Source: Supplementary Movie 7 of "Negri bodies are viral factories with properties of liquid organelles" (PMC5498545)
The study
The authors infect cultured cells with rabies virus and use live imaging, photobleaching and cytoskeletal drugs to examine the cytoplasmic inclusions called Negri bodies, where the virus transcribes and replicates its genome, and the viral ribonucleoproteins (RNPs: viral RNA with N, P and L proteins).

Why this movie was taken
It is part of the live description of infected cells, with no drug treatment mentioned. BSR cells (a BHK-21 hamster kidney clone) were infected with rCVSN2C-P-mCherry, a recombinant virus whose P protein carries mCherry, and imaged at about 16 h post infection. The single panel shows one channel in greyscale; bright signal should be P-mCherry. The authors say Negri bodies and RNPs were imaged: they call the larger inclusions Negri bodies and regard small dots as probably condensed RNPs. The clock shows acquisition time, 0 to 5 min; the frame count suggests about 1 s between distinct images. Scale bar 5 µm. The exact microscope is uncertain.

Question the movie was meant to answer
How do the labelled inclusions and small dots behave over several minutes in an infected cell?

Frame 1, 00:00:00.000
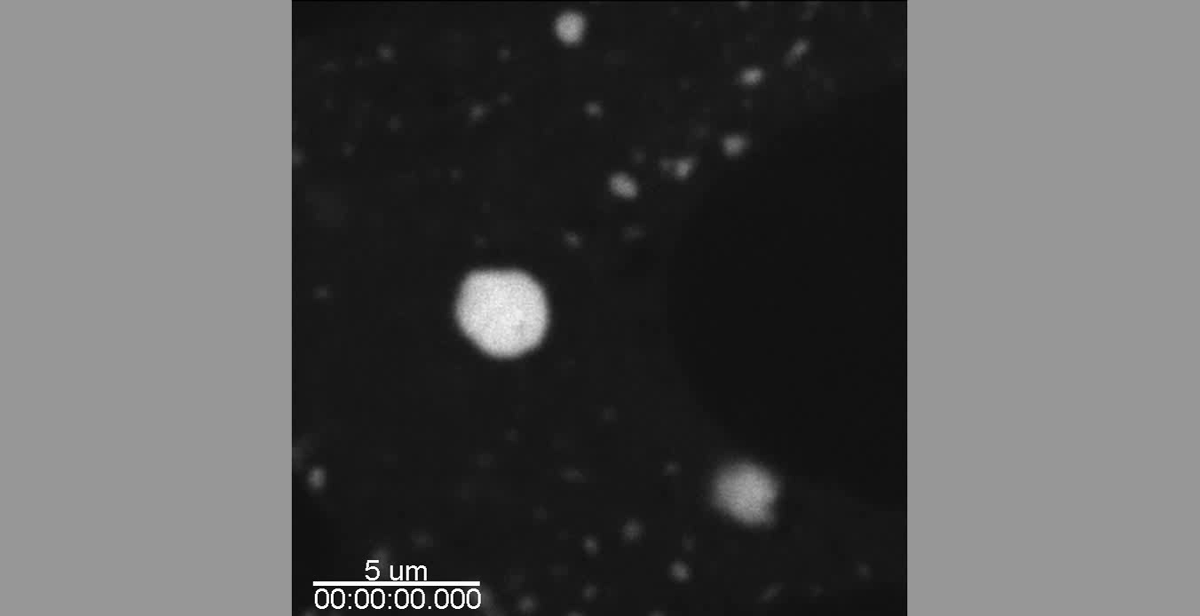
At about 16 h of infection, this BSR cell has concentrated much of its viral P protein into Negri bodies, the cytoplasmic factories where rabies virus transcribes and replicates its RNA. P tethers the polymerase L to the N-coated genome and keeps new N soluble until it wraps nascent RNA, so P-mCherry marks both the factories and the RNPs they make.

Here one Negri body nearly 3 µm across dominates the cytoplasm, and a dimmer one of about 2 µm lies beside a large, smooth-edged region almost free of P, probably the nucleus; the dimmer one may simply sit partly out of the focal plane. The larger body is compact, evenly filled and sharply bounded, as expected of a condensate rounded by surface tension, but its slightly flattened sides suggest that neighbouring structures press on it. A still image cannot show that it is liquid.

Smaller inclusions and many faint, near-diffraction-limited dots are scattered through the cytoplasm, several along the nuclear side. The dots are probably condensed RNPs, though small young inclusions could look alike. The movie will test whether the bodies deform, fuse or stay put, and whether the dots diffuse, travel along directed paths, or exchange with the bodies.

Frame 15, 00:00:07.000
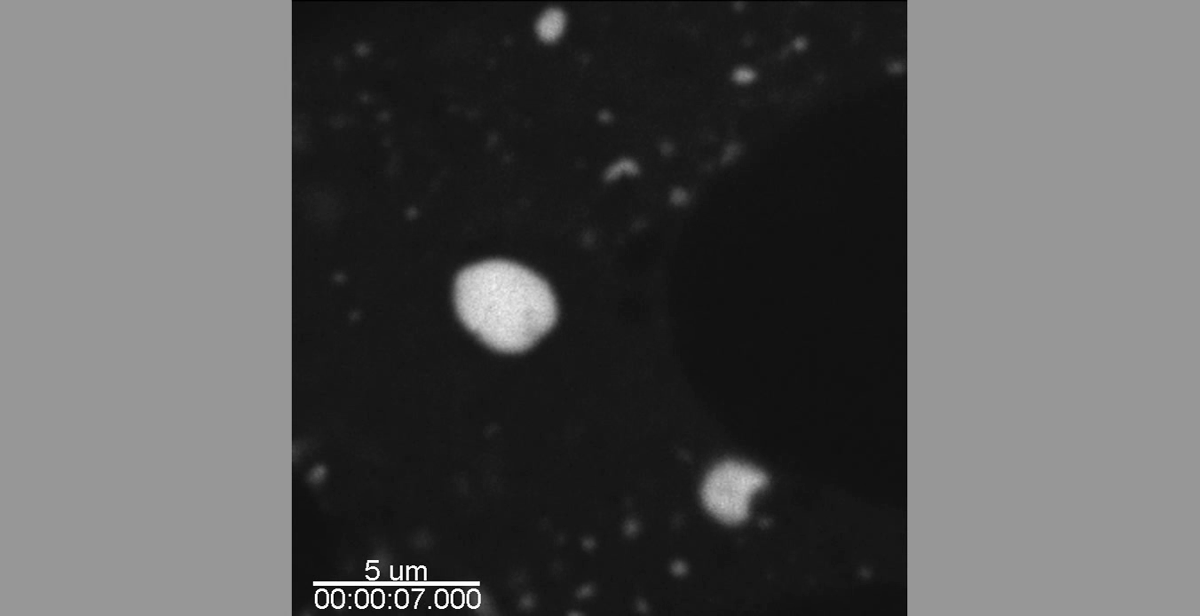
Both Negri bodies change shape within seconds without breaking, so they behave as soft, deformable material rather than rigid aggregates. The larger one stretches gradually from nearly round to an oval just over 3 µm long, keeping a smooth edge and fairly even P-mCherry. Its outline in this plane also grows slightly, more likely from a shift in depth than from new protein in 7 s.

The body beside the nucleus is still rounded at 4 s, then by 6 s acquires a notch that deepens to more than half a micrometre. An unlabelled organelle or vesicle is probably pressing into it; because the body also sharpens, movement into focus could be exposing an existing dent. A small inclusion nearby bends into a crescent, as if draped over something unseen.

Surface tension alone would round these bodies, so outside forces, perhaps from cytoskeleton or membrane traffic, probably deform them. Many faint dots shift or leave focus, but none can be seen fusing with or leaving a Negri body.

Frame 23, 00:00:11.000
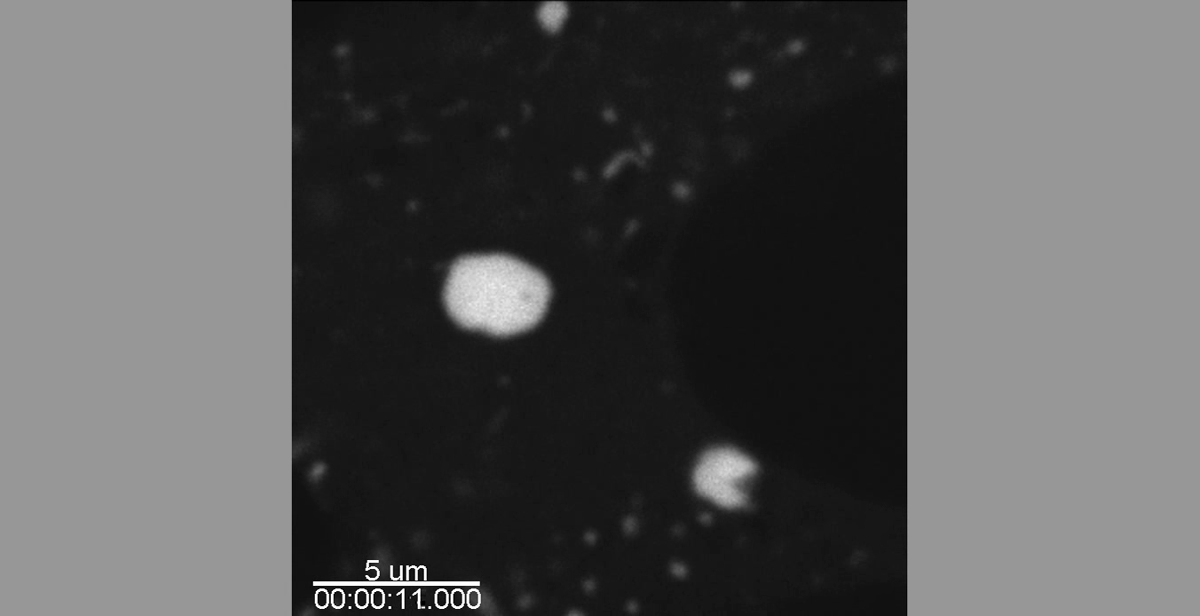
The large Negri body puts out a thin P-containing thread, as expected if a strand of viral material, perhaps an RNP, is being drawn out of the factory. A tiny projection at 8 s reaches about 1 µm at 9 s and 3.5 µm at 10 s, then only a faint stub and a faint dot along the same line remain at 11 s. An extension of over 2 µm in one second, in a nearly straight line, fits motor-driven pulling along a microtubule, though no cytoskeleton is labelled. In other work, rabies RNPs are ejected from Negri bodies and carried along microtubules (PMC9767369). The dot at the thread's far end was already nearby before it arrived, so that dot is not the ejected cargo. Because no particle can be followed away, a brief pull on soft material that then breaks or retracts is also possible.

The body itself flattens to about 3.2 by 2.4 µm. Beside the nucleus, the other body's notch nearly fills by 9 s, then reopens into a deeper wedge by 11 s. This reversal favours a mobile organelle pressing in and out, or passing through the focal plane, over permanent damage. The crescent inclusion also stretches into a thinner strand.

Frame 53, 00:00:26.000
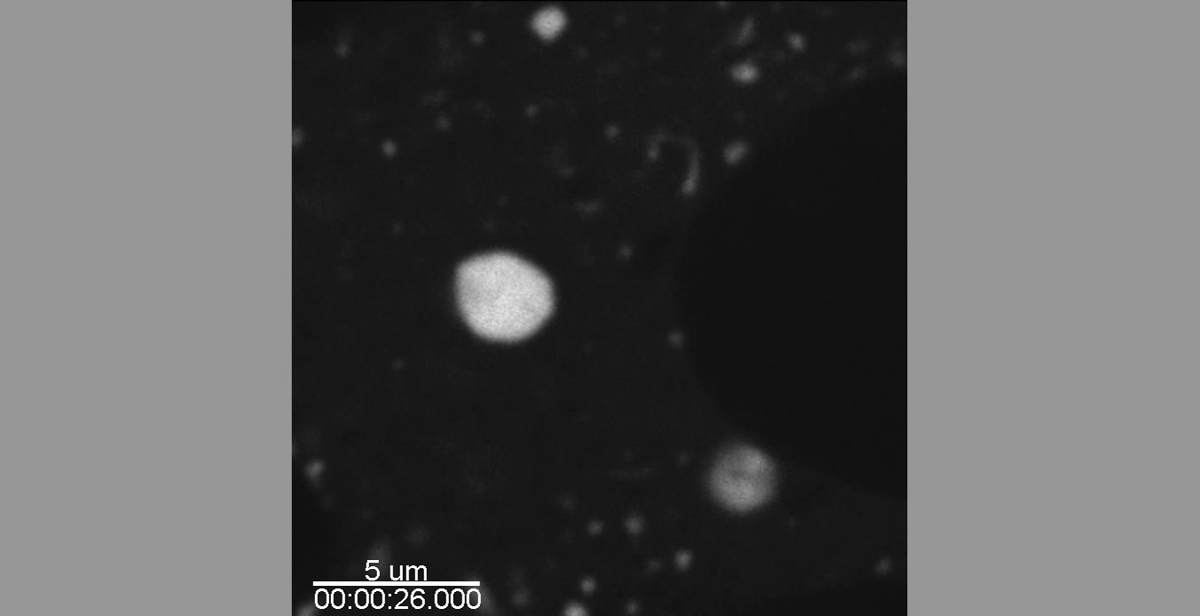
The large Negri body partly relaxes over about 15 s but is deformed again on the way, as soft, liquid-like material would be under uneven outside forces. It goes from about 3.1 by 2.4 µm to a rounder 3.0 by 2.5 µm at 18 s, becomes almost triangular at 22 s, and rounds again by 26 s. No thread emerges from either body here.

Beside the nucleus, the other body's wedge turns into a dim patch by 16 s, is nearly ringed by P-mCherry at 17 to 18 s, and by 26 s the body is a roughly 1.9 µm disc. P-rich material probably closed around or over the indenting organelle. Because the disc is also dimmer and softer-edged, however, the body may have tilted or moved in depth, hiding the dent.

The thin strand arches toward a pre-existing dot at 14 s, and a row of dots remains by 18 s. Beading of a fluid thread would explain this, as would focus loss. A new hooked strand of about 2.5 µm at 26 s suggests that small inclusions are still being stretched, perhaps along cytoskeletal tracks. No dot visibly joins either large body.

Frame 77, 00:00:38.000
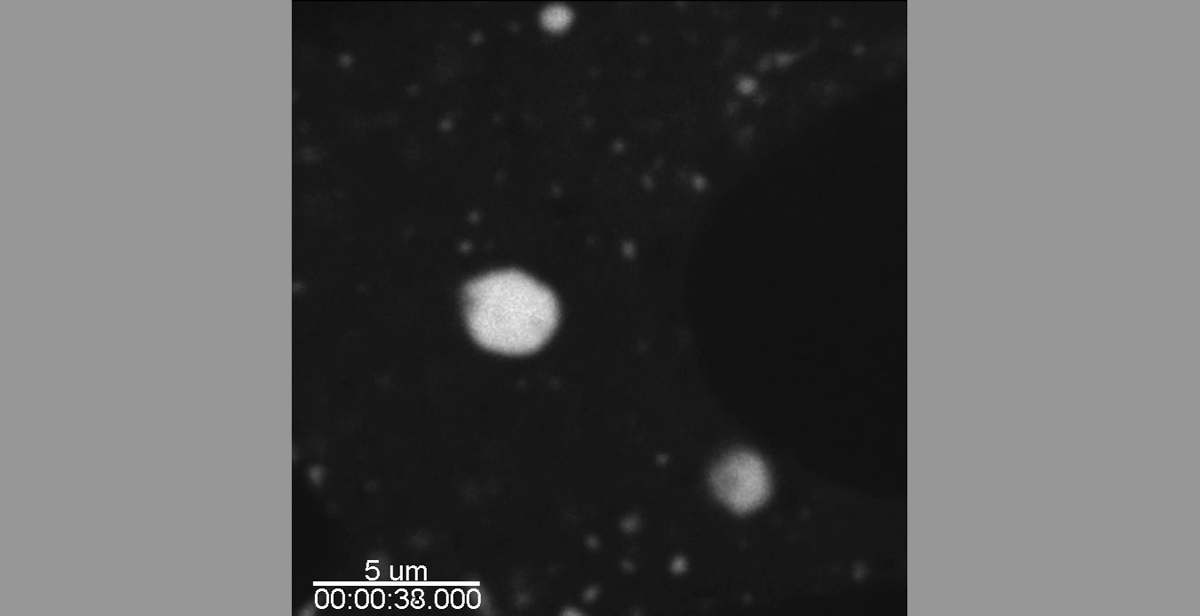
An unlabelled structure now appears to press against or into the large Negri body. A dim patch appears inside the body's margin at 28 s, is clearest at 32 s, then shifts to the edge and ends as a shallow notch at 38 s. An organelle or vesicle denting the body from above or below, then slipping off its side, would explain this; a transient internal P-poor pocket opening at the surface is an alternative. The body otherwise stays about 2.9 by 2.7 µm and drifts about 0.5 µm, while the one beside the nucleus barely moves, so the drift is local.

The nuclear-side body remains a slightly uneven disc, without its deep wedge. The hooked strand is replaced by a dot by 28 s. Farther along the nuclear side, an inclusion elongates by 30 s, and dots lie in a row at 34 to 36 s, fitting stretching and beading or alignment on a cytoskeletal track. Two dots appear near the new notch at 38 s, but their origin is unseen, so ejection is unproven.

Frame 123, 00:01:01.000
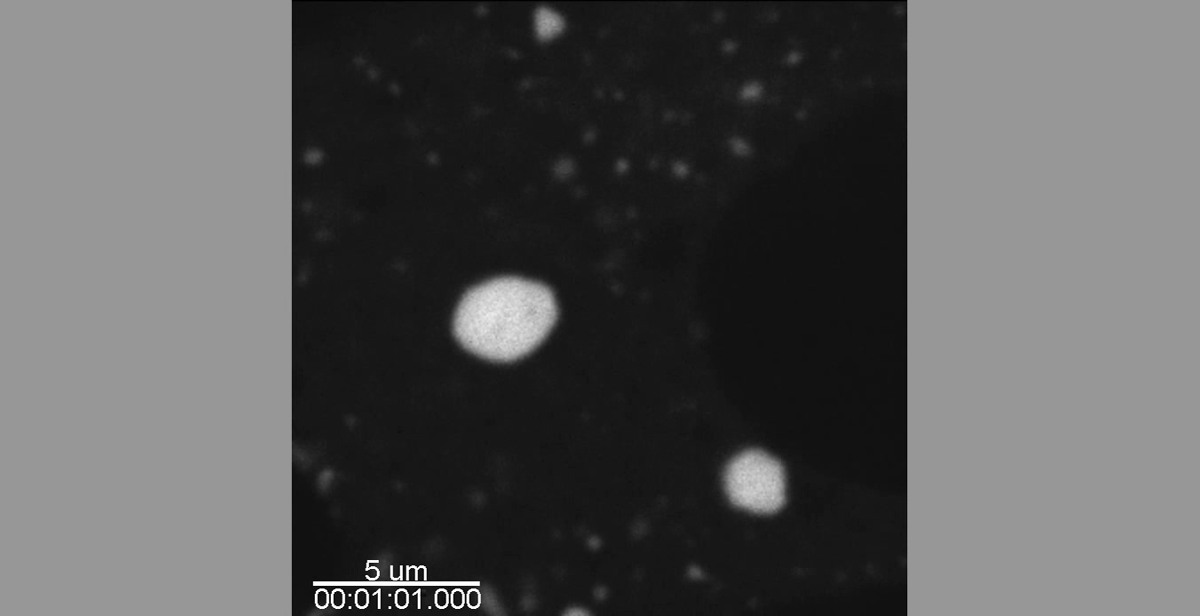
The Negri bodies keep being dented and recovering, and P-containing strands or particles appear against both of them. The large body's shallow notch persists as a dim margin at 42 s and is gone by 46 s; a different dent at 51 s fills within about 2 s, which supports soft, probably liquid-like material.

At 50 s a faint beaded line leaves the large body's nucleus-facing side, and at 52 s a dot sits about 0.4 µm off that side. An RNP leaving the factory would explain this, but other dots already lie along the line, so passing particles remain possible.

The nuclear-side body is notched at 42 s, fills by 46 s and loses P signal from a different side at 50 s. Dents at changing sites favour moving organelles over one fixed obstacle. A 1.7 µm streak lies against its outer side at 54 s. At 55 s a blob touches that side, while a thread nearly 1.5 µm long extends from the body's opposite side along the nuclear margin. Viral material may be drawn out of the body, or a fast strand may be passing it; one second per image cannot separate these.

By 61 s the nuclear-side body is compact, sharp and brighter, more likely back in focus than loaded with new P. It shifts about 0.6 µm between 57 and 61 s while the nuclear margin stays put, so the force is local.

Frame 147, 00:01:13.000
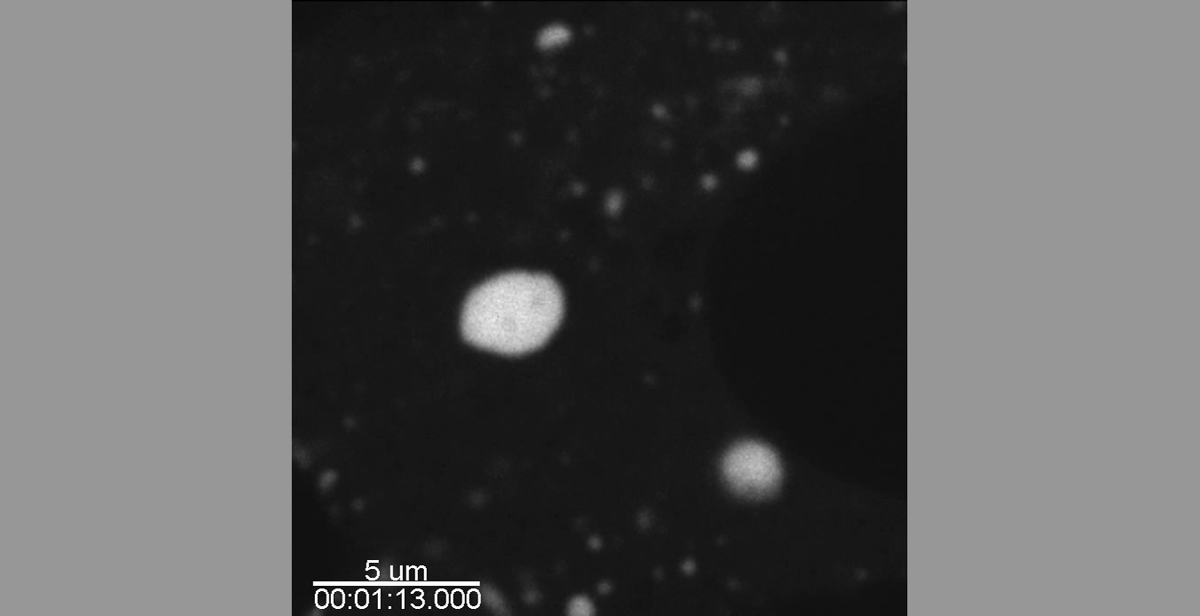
The two Negri bodies meet little new deformation here, showing that they can hold a shape while other small viral structures move around them. The large body stays a tilted oval of about 3.1 by 2.6 µm and drifts about 0.3 µm. Since surface tension should round it if it is liquid, an uneven load probably still holds it oval. A small P-poor spot near one margin recurs in most sampled frames, so it is probably a real inclusion or dent rather than noise.

The nuclear-side body loses its corners by 69 s and becomes a dimmer, roughly 1.9 µm disc. It may be relaxing, but its blurred edge suggests that it has moved partly out of focus.

Far from the nucleus, a small inclusion changes from angular to tailed, then cap-like, then oval, so it too is deformable. One dot stays beside the nuclear margin from 63 s, perhaps tethered or confined, while others shift. An elongated dot brightens by 69 s where fainter ones lay, fitting either merging or entry into focus.

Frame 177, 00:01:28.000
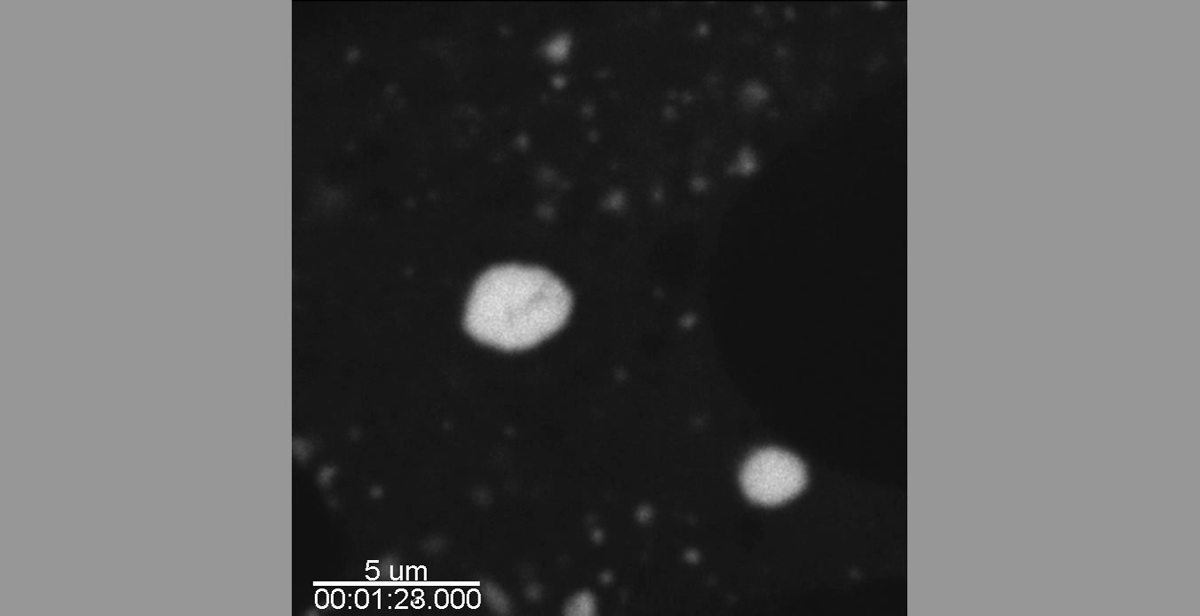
The large Negri body now shows internal structure: its P-poor spot lengthens into an oblique dim seam about 1.3 µm long, clear by 86 to 88 s and running toward a second faint spot already present at 73 s. A tubular organelle or membrane lying across or embedded in the body would explain this; a furrow on its surface seen in section is an alternative. P has not visibly filled the seam, so something probably holds it open. The body stays oval, about 3.2 by 2.5 µm.

The nuclear-side body is pulled out to a point along the nuclear margin at 74 to 75 s, ending in a faint P-containing tip, and the tip is gone by 76 s. A brief local pull on soft viral material fits best; no particle is seen to break off. The body shifts about 0.5 µm meanwhile, rounds by 83 s, looks angular at 86 s, then becomes a sharper oval of about 1.9 µm. Repeated deformation and recovery again fits soft material under changing forces, although its sharpening suggests a return to focus.

Faint streaks in the cytoplasm at 76 and 78 s may be stretched strands or RNPs moving along tracks. No dot visibly fuses with or leaves either large body.

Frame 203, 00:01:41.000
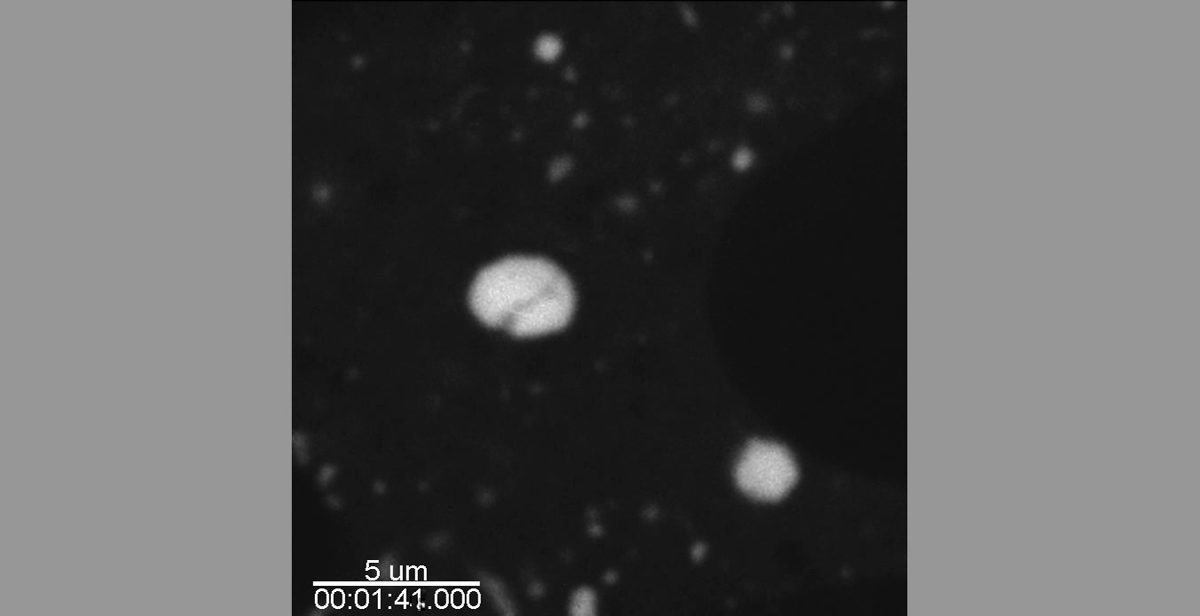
The large Negri body appears to release a P-containing particle at 89 to 91 s, the behaviour expected if a newly made RNP leaves the factory. A stub rises from its nucleus-facing end at 89 s, becomes an attached rod reaching 1.3 µm at 90 s, and at 91 s is a separate rod 0.9 µm long, 1.4 to 2.2 µm from the edge, with only a faint trace behind it. Its tip moves outward at roughly 0.4 to 0.9 µm per second, then cannot be followed. Ejection and transport along microtubules are known for rabies RNPs (PMC9767369); here neither viral RNA nor a track is labelled, and shedding of a bit of P-rich material would look similar.

A narrow P-poor structure also cuts farther through this body and opens at its surface. The seam lengthens to about 2 µm by 96 s, and a notch appears on the side away from the nucleus at 99 s and deepens by 101 s. A membrane tubule or cytoskeletal bundle wedged into soft viral material would explain this, as would a surface fold. The rod left roughly in line with the seam, so one track might run through both, but that is a guess.

Two irregular small inclusions become compact and round by 96 s, as surface tension would produce. The nuclear-side body turns slightly angular.

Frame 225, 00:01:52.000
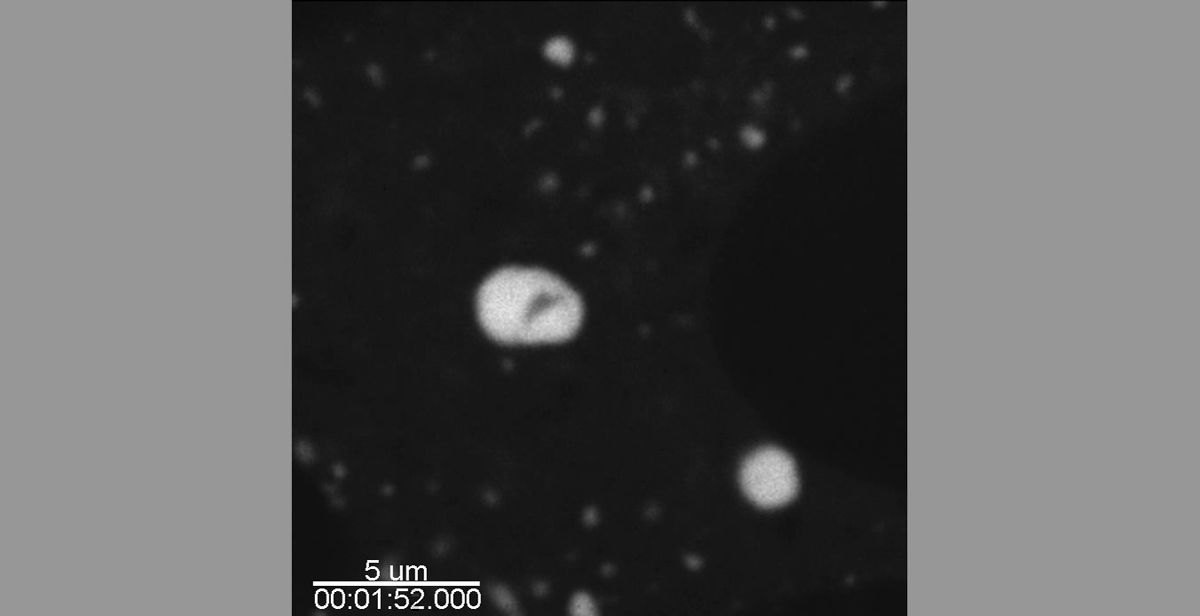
The large Negri body seals its surface within about 2 s while a P-poor space stays open inside, which favours soft material flowing around an obstacle. The notch is gone by 103 s, leaving a compact dim pocket with the thin seam running on from it. The pocket lingers near the centre, then between 108 and 110 s enlarges and shifts roughly 0.5 µm along the seam toward the nucleus-facing end, about 1 µm from the original notch. An organelle or bulging membrane tubule sliding along the crease would explain this; cytosol trapped as a fold closed, or a tilting furrow, remain possible. By 112 s the outline bulges unevenly near the pocket and the body has drifted about 0.4 µm, so forces still act on it.

The nuclear-side Negri body loses its corners, regains some at 106 s, then smooths again. A small inclusion by the nuclear margin becomes lopsided at 106 to 108 s, then compacts, fitting brief stretching or contact with a neighbouring dot. Nothing visibly joins or leaves either large body.

